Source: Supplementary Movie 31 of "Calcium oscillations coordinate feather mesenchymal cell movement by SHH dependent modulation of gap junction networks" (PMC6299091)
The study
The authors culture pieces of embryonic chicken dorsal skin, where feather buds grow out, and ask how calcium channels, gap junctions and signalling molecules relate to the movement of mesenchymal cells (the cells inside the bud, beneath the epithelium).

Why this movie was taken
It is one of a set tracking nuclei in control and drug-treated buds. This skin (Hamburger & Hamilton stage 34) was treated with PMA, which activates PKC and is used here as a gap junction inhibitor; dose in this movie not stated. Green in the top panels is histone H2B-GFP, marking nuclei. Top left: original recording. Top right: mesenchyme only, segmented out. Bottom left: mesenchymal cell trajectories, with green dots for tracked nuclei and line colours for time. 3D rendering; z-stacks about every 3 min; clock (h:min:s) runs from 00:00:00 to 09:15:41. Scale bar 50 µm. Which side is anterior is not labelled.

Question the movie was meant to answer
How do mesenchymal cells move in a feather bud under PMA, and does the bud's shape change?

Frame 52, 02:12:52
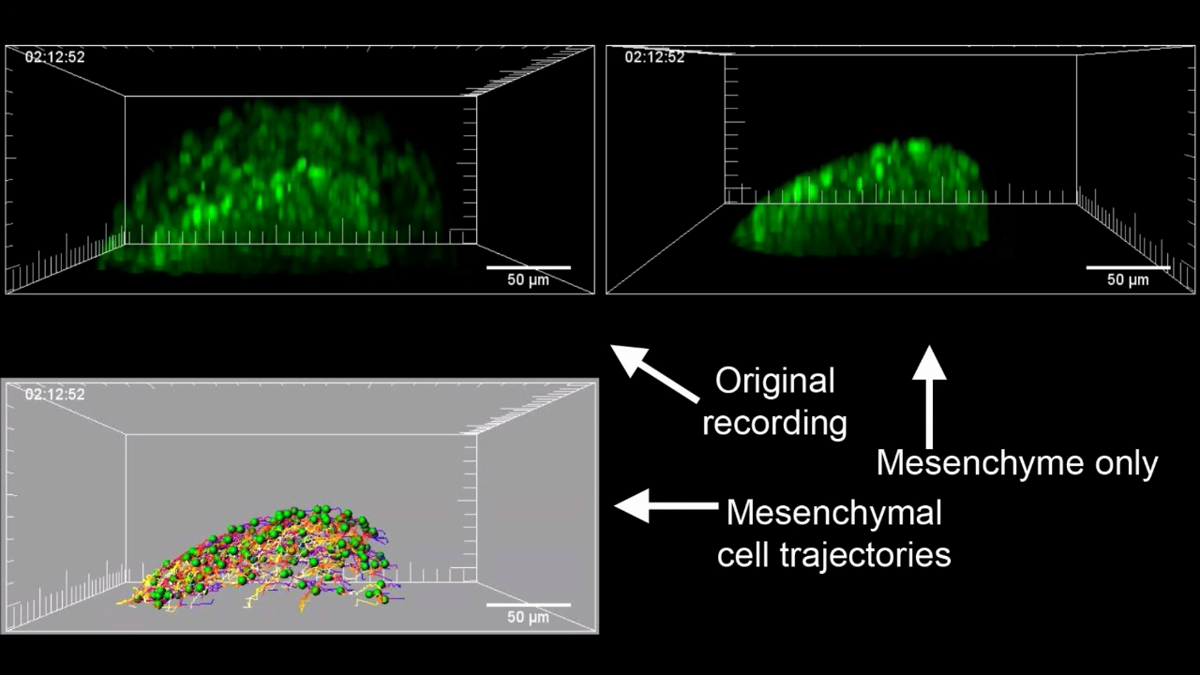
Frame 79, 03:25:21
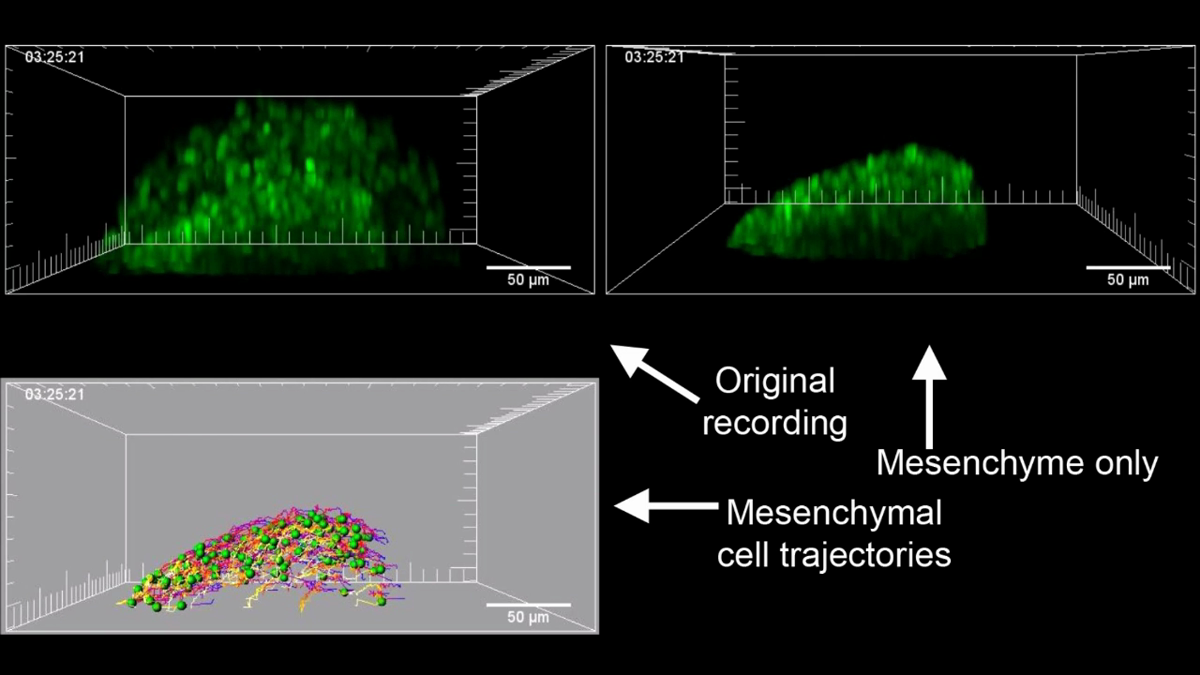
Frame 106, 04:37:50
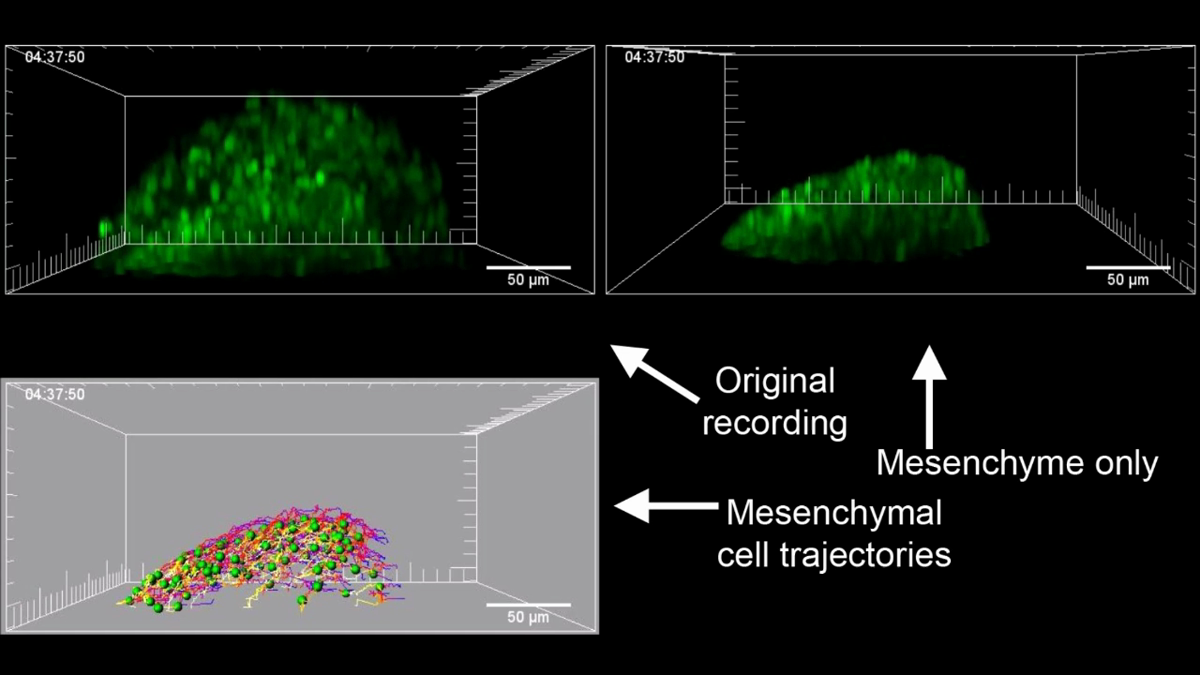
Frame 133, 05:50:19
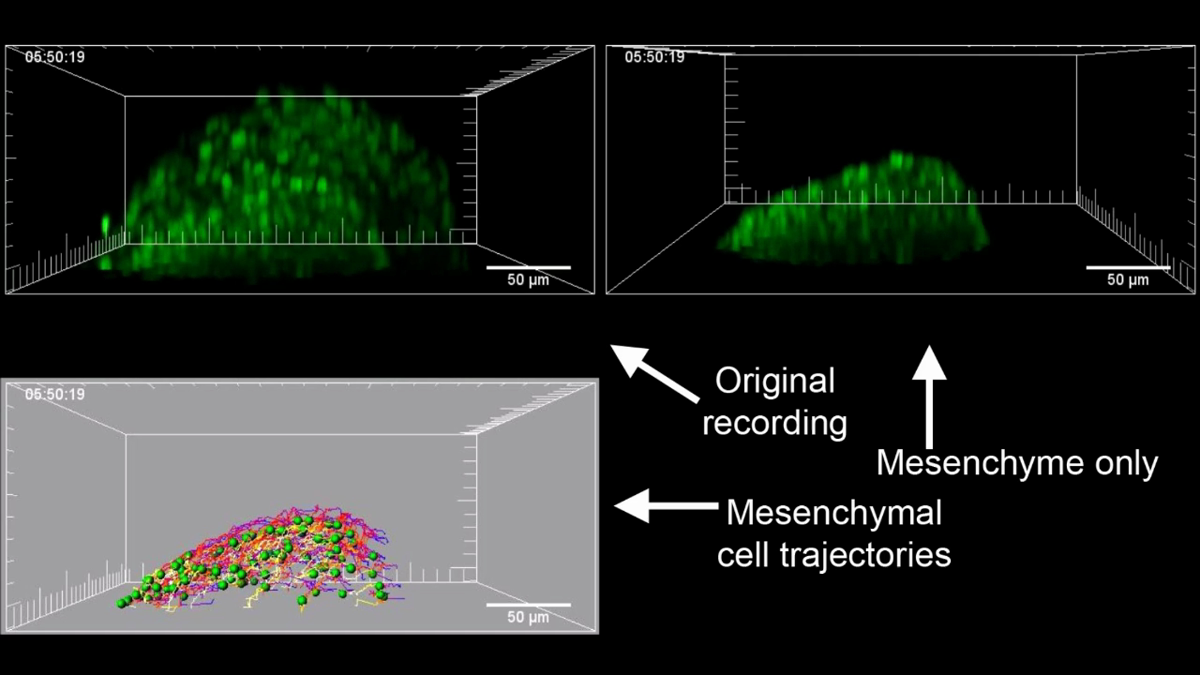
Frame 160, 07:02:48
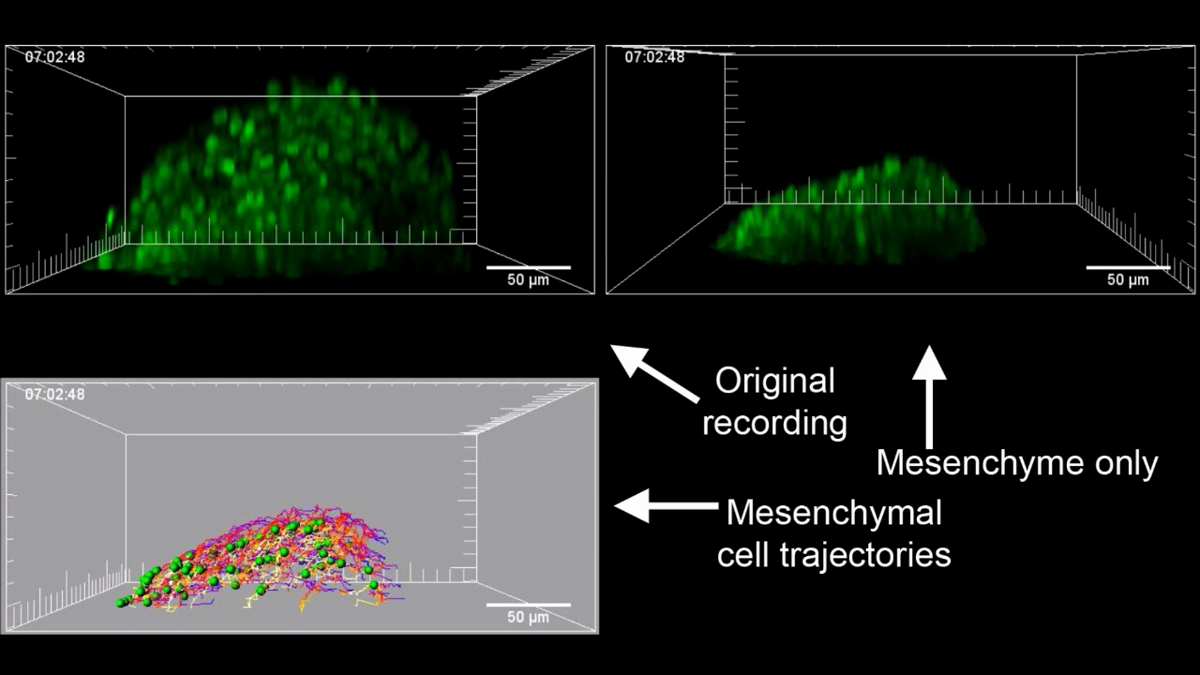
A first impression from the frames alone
Epithelium and mesenchyme slide past each other in opposite directions under PMA. Seen: after about an hour of shared shift, cap nuclei stop following the core, then travel toward the steep side (about 20 µm in total) while upper core nuclei travel toward the gentle flank (about 30 µm). Established: bud layers signal across a basement membrane, and in normal buds mesenchymal movement contributes to directional outgrowth. Inference: the interface has slipped or is strongly sheared, so PMA may release mechanical coupling between layers as well as, or instead of, gap junction coupling between cells. The cap rising on its gentle side and sinking early on its steep side resembles rotation or explant curling, but the core's gentle side does not rise with it, so a single rigid roll fits poorly.

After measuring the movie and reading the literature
Feather bud skin and core move oppositely
In one PMA-treated chick feather bud followed by its nuclei, the outer layer drifted toward one side while the inner tissue drifted the other way, about 48 µm apart in nine hours, which was not sustained in the one untreated bud or three buds on other drugs that were measured the same way.

What is untested comes first. No basement membrane marker, adhesion measurement or raw 3D stack is available, there is one PMA nuclear bud, and the source's PMA figure panels (Supplementary Figs 6e,f, 9a, 10c) could be read only as legends. The claim that PMA releases layers from each other is therefore inference.

A feather bud is a dome of epithelium over a mesenchymal core. In normal elongation the core rises and leans posteriorly. The paper says that under PMA mesenchymal cells move anteriorly and downward, but it excluded epithelial cells before tracking.

The observation holds in this bud. For about an hour cap and core drift left together near 9 µm/h at mid-bud. From 2 to 7 h the mid cap moves right at about 4 µm/h while the upper core moves left at 4, then 1.6 µm/h. The difference is above zero in 4 of 5 windows and integrates to about 48 µm. Kymographs show it nucleus by nucleus, and patch correlation agrees from frame 52; before that the cap is nearly still rather than moving right. One part of the core, its left third at f106-160, does not move left.

A rigid roll is not enough: the horizontal-velocity gradient is roughly 2.5 to 6 times the rotation estimate in 4 of 4 windows. Some roll is probably present. Non-rigid motion also appears in some control, nifedipine and carbenoxolone windows, but smaller or briefer.

Sustained opposed motion is absent in 4 of 4 non-PMA buds, one per condition: integrated differences are -4 µm (control), -2 (nifedipine), 9 (carbenoxolone) and -1 (cyclopamine). Carbenoxolone does split early, by 2.4 and 4.3 µm/h over the first 2.2 h, then stops. Movie 27, a PMA calcium section with different reporters and so presumably another bud, shows upper patches going right by up to about 22 µm and 10 of 12 lower core patches going left, only 4 beyond 2 SE; it is vortex-like and has no matched control here. It is support, not replication.

The simplest reading is that the mesenchyme retracts while the cap keeps its ordinary posterior movement, shearing the zone between them. Whether adhesion is lost, and whether PKC or gap junctions matter, is open; a reviewer raised PMA's specificity. The growing distance between outlines may be a cleft, thickening, mask or signal loss.

The nearest paper opened, from 2026, reports scale epidermis moving posteriorly over dermis that moves little. What remains new is sustained opposite movement in elongating buds under PMA. A decisive test would label the membrane, track both layers in raw stacks of several buds, and add an inactive phorbol, a PKC inhibitor and a connexin-specific block.

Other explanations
1) Rigid roll or explant curling: a component is likely. The rotation estimate is 17-41% of the shear estimate (ratios), and Movie 27's field looks vortex-like and was not tested for rigid rotation. As sole cause about 15%. 2) Core retraction with an intact, deforming interface: fits all measurements, about 55% as the driver; overlaps the main explanation. 3) Stage drift: cannot give opposite signs; may explain the shared first-hour shift. 4) Segmentation mask or depth loss: opposed motion is present in the unsegmented view, so not its cause; but the widening cap-core gap may be mask, signal loss, epithelial thickening or a cleft. 5) Yaw about the vertical axis: predicts mixed signs in the core; the core is mostly leftward, though one third in one window is not. Movie 27 is an 18 µm section, which argues against front/back overlay there, but yaw was not tested in 3D. 6) General drug or culture effect: carbenoxolone's early split (2.4 and 4.3 µm/h, f1-52) shows layers can part briefly without PMA.

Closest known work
PMC6299091 (source, opened): same mesenchymal reversal under PMA; epithelium not tracked, relative motion not analysed in the passages read. PMC13226717 (EMBO J 2026, passages opened), the nearest other paper: in scutate scales epidermal cells migrate anterior-to-posterior while dermal cells show limited posterior/vertical movement, and in E17 follicles cell populations flow in different directions. So layers with different flows in avian skin are known; what is left as new is sustained opposite motion of cap and core in elongating buds under PMA. PMC8214094 (iScience 2021, passages opened): electric-field bud orientation acts through the epithelium; no sliding found. PMC5061546 (search result only): epithelia and basement membranes slide in C. elegans. PMC7108867 (search result only): fibronectin adhesion under shear between zebrafish tissues.

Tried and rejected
First tracking caught axis ticks as false rows; repeated with an axis exclusion. First phase-correlation run failed on a library argument and was rewritten. Overlaying the two panels was rejected because their cameras differ in tilt, so layer thickness and cleft width could not be measured. Drift, duplicate frames, mask motion and a sole rigid 2D roll do not explain the result. Searches on feather mechanics, phorbol ester in feather or basement membrane, sliding and gap junctions gave no match. Open-literature search only; older chick-skin work may be missed.

